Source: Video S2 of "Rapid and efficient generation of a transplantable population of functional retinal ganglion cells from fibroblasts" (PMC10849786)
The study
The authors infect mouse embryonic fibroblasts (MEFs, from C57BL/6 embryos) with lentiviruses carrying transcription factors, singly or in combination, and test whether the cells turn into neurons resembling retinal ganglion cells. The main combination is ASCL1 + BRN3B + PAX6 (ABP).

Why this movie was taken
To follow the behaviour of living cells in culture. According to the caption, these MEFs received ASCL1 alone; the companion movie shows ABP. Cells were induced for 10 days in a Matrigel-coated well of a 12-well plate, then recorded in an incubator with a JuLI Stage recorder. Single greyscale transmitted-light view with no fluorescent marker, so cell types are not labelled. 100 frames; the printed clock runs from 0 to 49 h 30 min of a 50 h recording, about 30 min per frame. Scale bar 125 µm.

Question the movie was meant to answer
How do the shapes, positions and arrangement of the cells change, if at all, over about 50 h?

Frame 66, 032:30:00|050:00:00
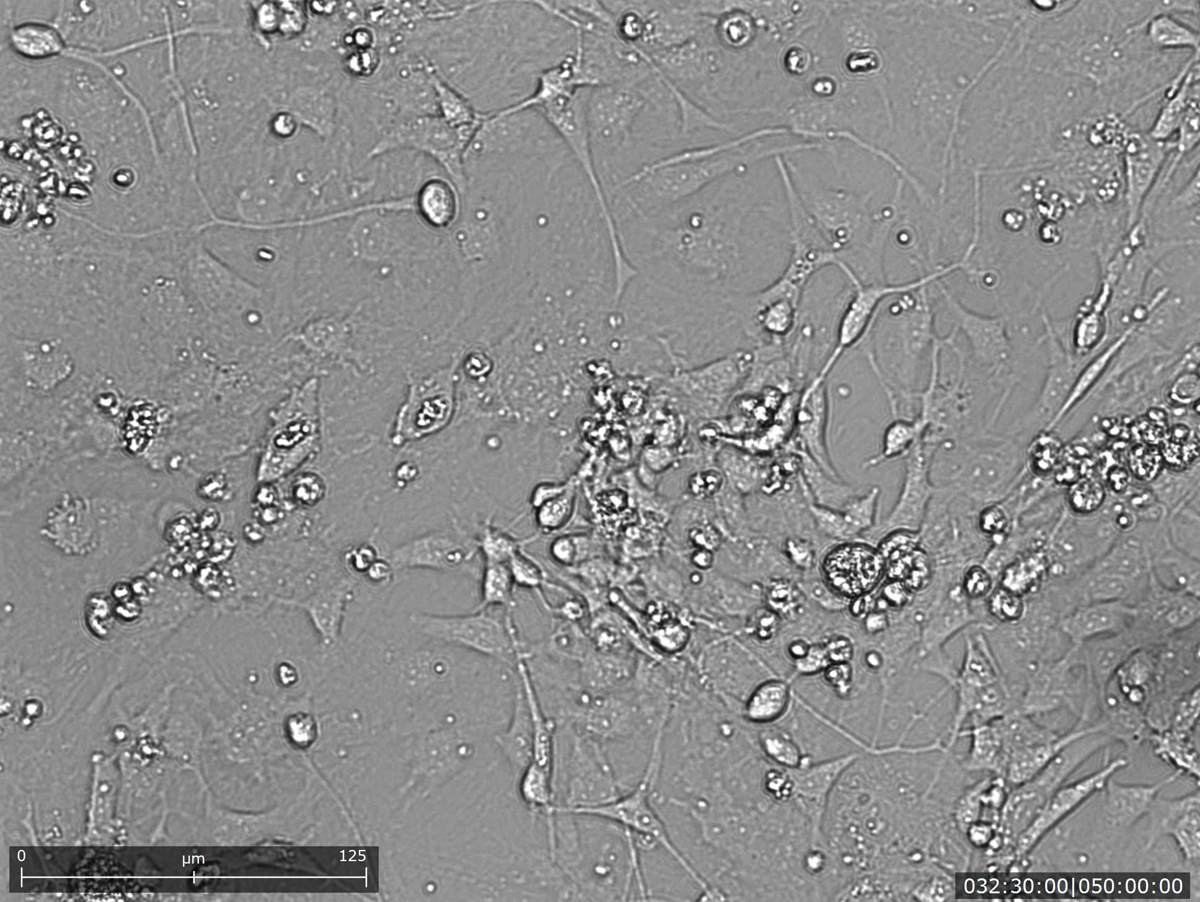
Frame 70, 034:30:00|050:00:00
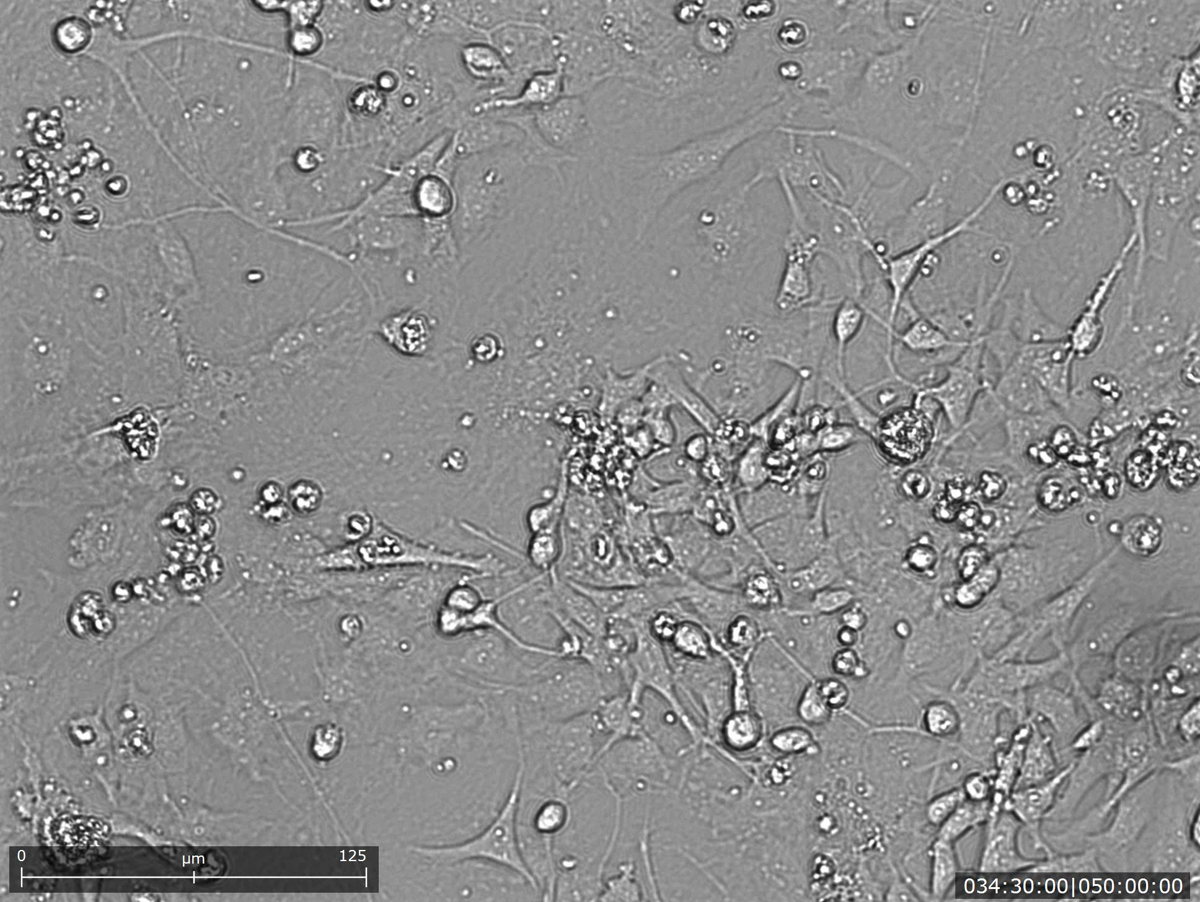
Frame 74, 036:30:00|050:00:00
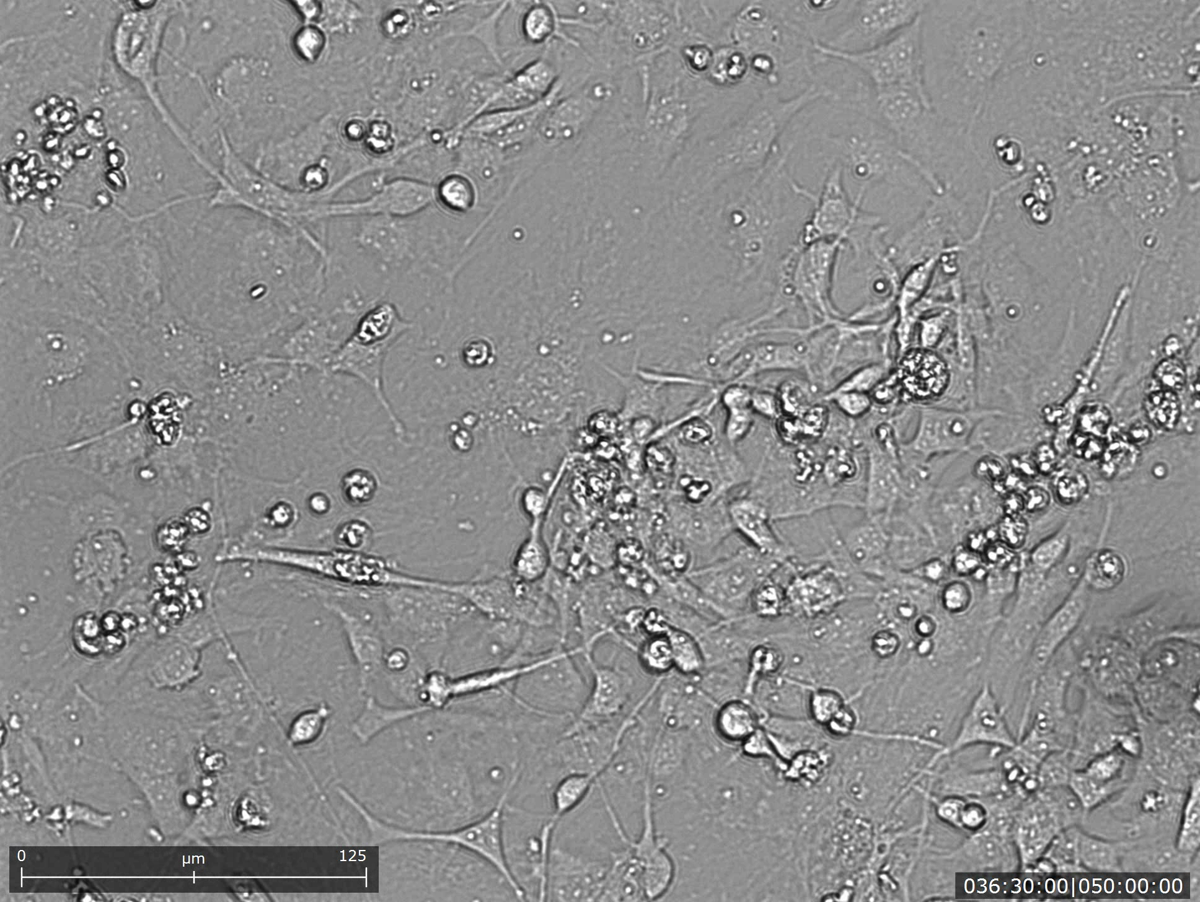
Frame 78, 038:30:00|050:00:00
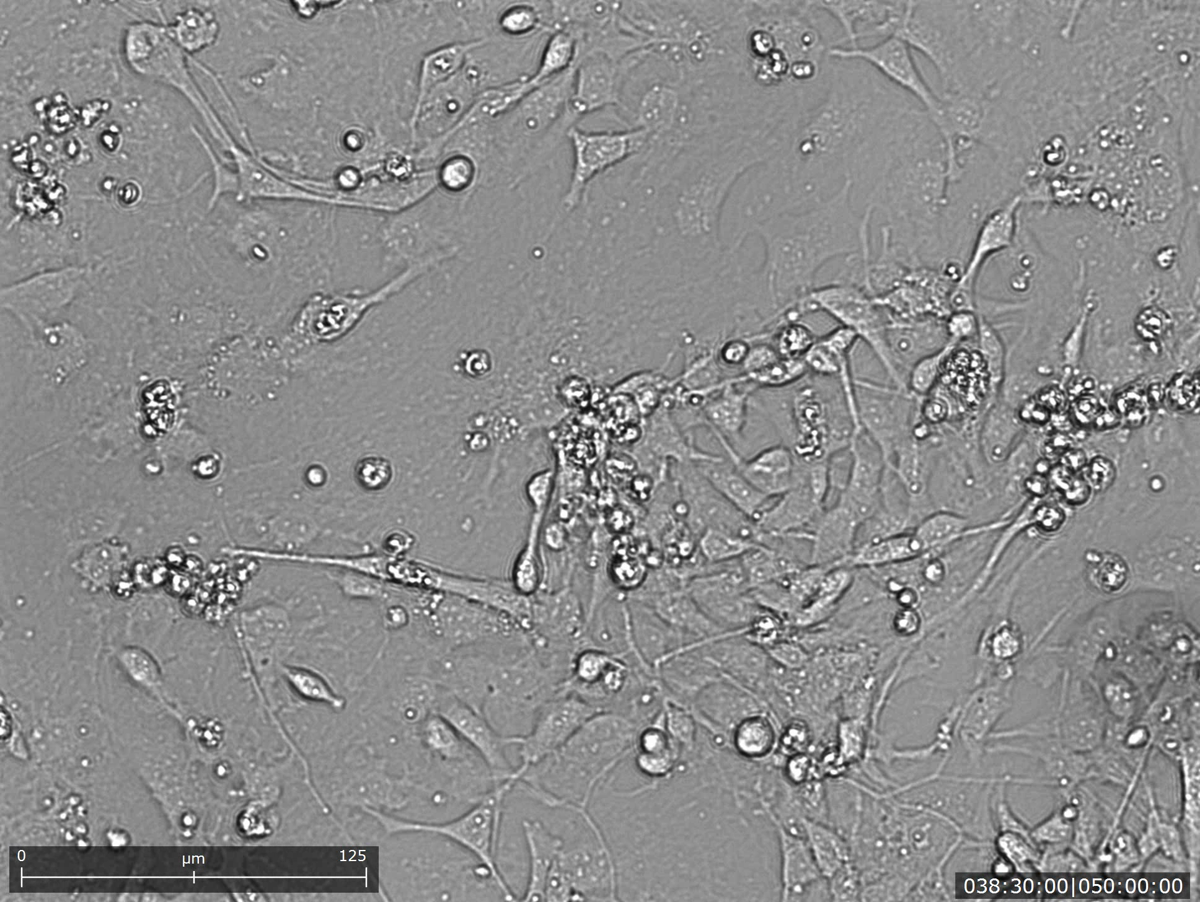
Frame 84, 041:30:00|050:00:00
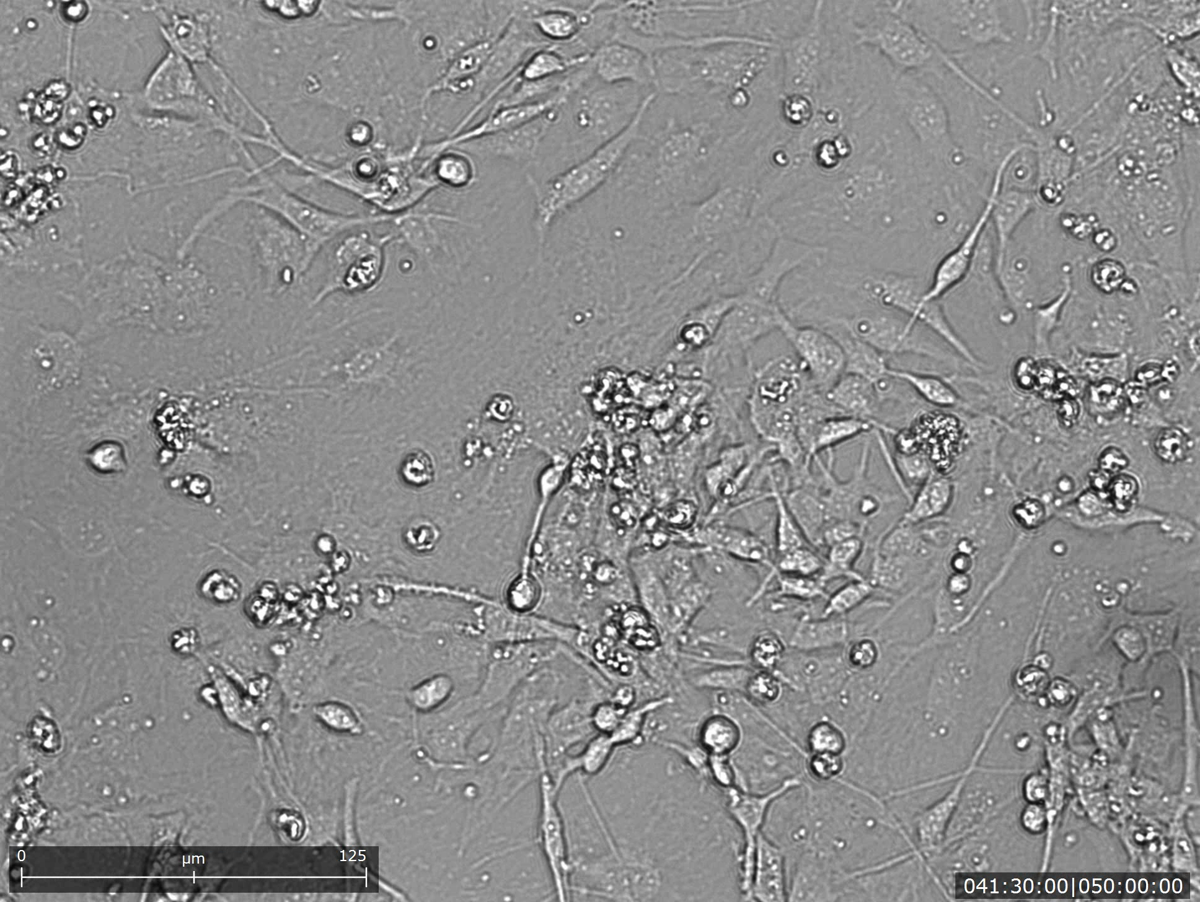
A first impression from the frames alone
One cell appears to keep a long process for about 17 h, which is tightened from a shared bundle into a straight shaft. Seen: a rounded cell with a long process flattens by about 35:30. Its process joins a multi-cell bundle in frames 77-88, then appears as a single straight shaft of about 80 µm from frame 91 to 100 while the body creeps along it. Most other processes here last only hours. Established: neurites can persist and bundle, but bipolar fibroblasts also keep tails. Inference: this is the best candidate in the field for an ASCL1-responding cell. Straightening suggests the shaft bears tension and is anchored at its far end.

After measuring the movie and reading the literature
Club-shaped cell keeps a process among other cells
One followed cell always has a process for about 18 hours, but that process loses or reroutes its far part, the late straight shaft is shared with other cells, and a neighbouring round cell keeps a longer process for about as long.

No marker, empty-vector movie, cut or contractility block exists, so cell identity and tension are untested. What follows is one cell in one movie.

The club-shaped cell is real: its body is visible in 39 of 39 frames from its entry at about frame 62. What the first reader treated as one process kept for 17 h is less simple. The process is born in view: 20 µm at frame 64, 54 at 66, 123 at 70, about 34 µm/h, and already down to 92 by 76. A second branch is gone or reduced by 73-74. The process crosses the older process of a round bright cell, a flat cell crawls through the crossing, and between frames 76 and 77 the blunt distal part disappears. A proximal stretch stays attached, but its far end is lost among at least two other contributors.

The later 'single straight shaft' is composite. A granular cell lies on its right part in 91-96, and in 97-100 it is continuous with a flat cell by the sphere, with a double outline. The cell therefore always has some process for about 18 h; persistence of the same whole process is not shown.

The straightening is half right. In 40 µm windows the path is bent in 3 of 4 measured bundle frames (0.968, 0.975, 0.940 at 78, 82, 88; 0.996 at 86) and straight in 93-99 (0.990-0.996), as the first reader saw, and as tightening would give. But it was equally straight before bundling (0.988-0.996, frames 68-76) and bows again at 100 (0.972, two windows). Meanwhile the body moves into line with the far end, which could produce the same change. V-shaped junctions suggest some tension; anchoring is untested.

Whether this is the best ASCL1 candidate is doubtful. The 'small sphere' is a round cell whose thin process reaches about 146 µm by frame 35 and is followed to about 72, roughly 19 h, with some ambiguity at 50-58. By form it is at least as neuron-like (inference). In the ABP movie straight cables recur, and one spindle cell stays on one for 15 h.

The passages and figures I opened in the source (1, 2, 4, 5) treat neurite number, roundness and clustering, not process lifetime or tension; Data S1 was unavailable. Shaft bundling under tension is well described for axons (PMC5478281). I read this as ordinary outgrowth, contact between processes and body translocation: worth fixing and staining both cells, but not new in kind.

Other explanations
1. Bipolar fibroblast with a leading process or tail in a crowded culture, no neuronal identity: about 25%. For: flat body, translocation, changing processes; another flat cell here makes a straight process too (lower cell, frames 88-97). Against: a thin process over 100 µm long from a rounded body; not decisive.
2. The first reader's version, one persistent process tightened under its own tension against a far anchor: about 10%. For: V-shaped junctions; bend in 78, 82 and 88 gone by 93-99. Against: distal part vanishes at 76-77, the late shaft is composite, straightness only returns to its pre-bundle value, it bows again at frame 100 (2 windows), and the body moved into line with the shaft. A tensile component inside the main reading is not excluded.
3. Wrong-cell linking of the body: under 5%; seen in 39 of 39 frames. Wrong linking of the DISTAL process is part of the main reading.

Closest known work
Nearest opened: PMC5478281 (passages): olfactory axons zipper along their shafts by a balance of adhesion and tension; chord/contour straightness rises when tension rises. Same: shafts joining, V-shaped junctions, straight bundles. Different: identified neurons, minute-scale imaging and force measurement; here one unmarked MEF at 30 min. What is left as new: only the setting (ASCL1-treated MEFs) and the body moving along the shared cable, in one cell. PMC10849786 (opened): source, compares neurite number and clustering only. Abstract openings only: PMC4699001 (axon zippering in culture), PMC6333439 (Ascl1 alone in mouse fibroblasts, methylation), PMC6863396 (rear retraction and membrane tension, relevant to the fibroblast rival).

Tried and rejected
Whole-path straightness was compared first, but lengths differ, so fixed 40 µm windows were used. The tracer does detect bending (78, 82, 88, 100), so equality before and after is informative; but waypoints were hand-set, frames 86-95 and 100 give few windows (none at 90 and 91), and starts at 82 and 88 kink. The frame 75 trace ran past the tip in a check and was shortened in a check. Drift as the cause of body motion was rejected: motion remains after correction. First tracing run failed on a software error. A guessed paper id was unrelated. No census of process lifetimes was made, and the comparison cell's identity at frames 50-58 was not re-examined at high zoom.

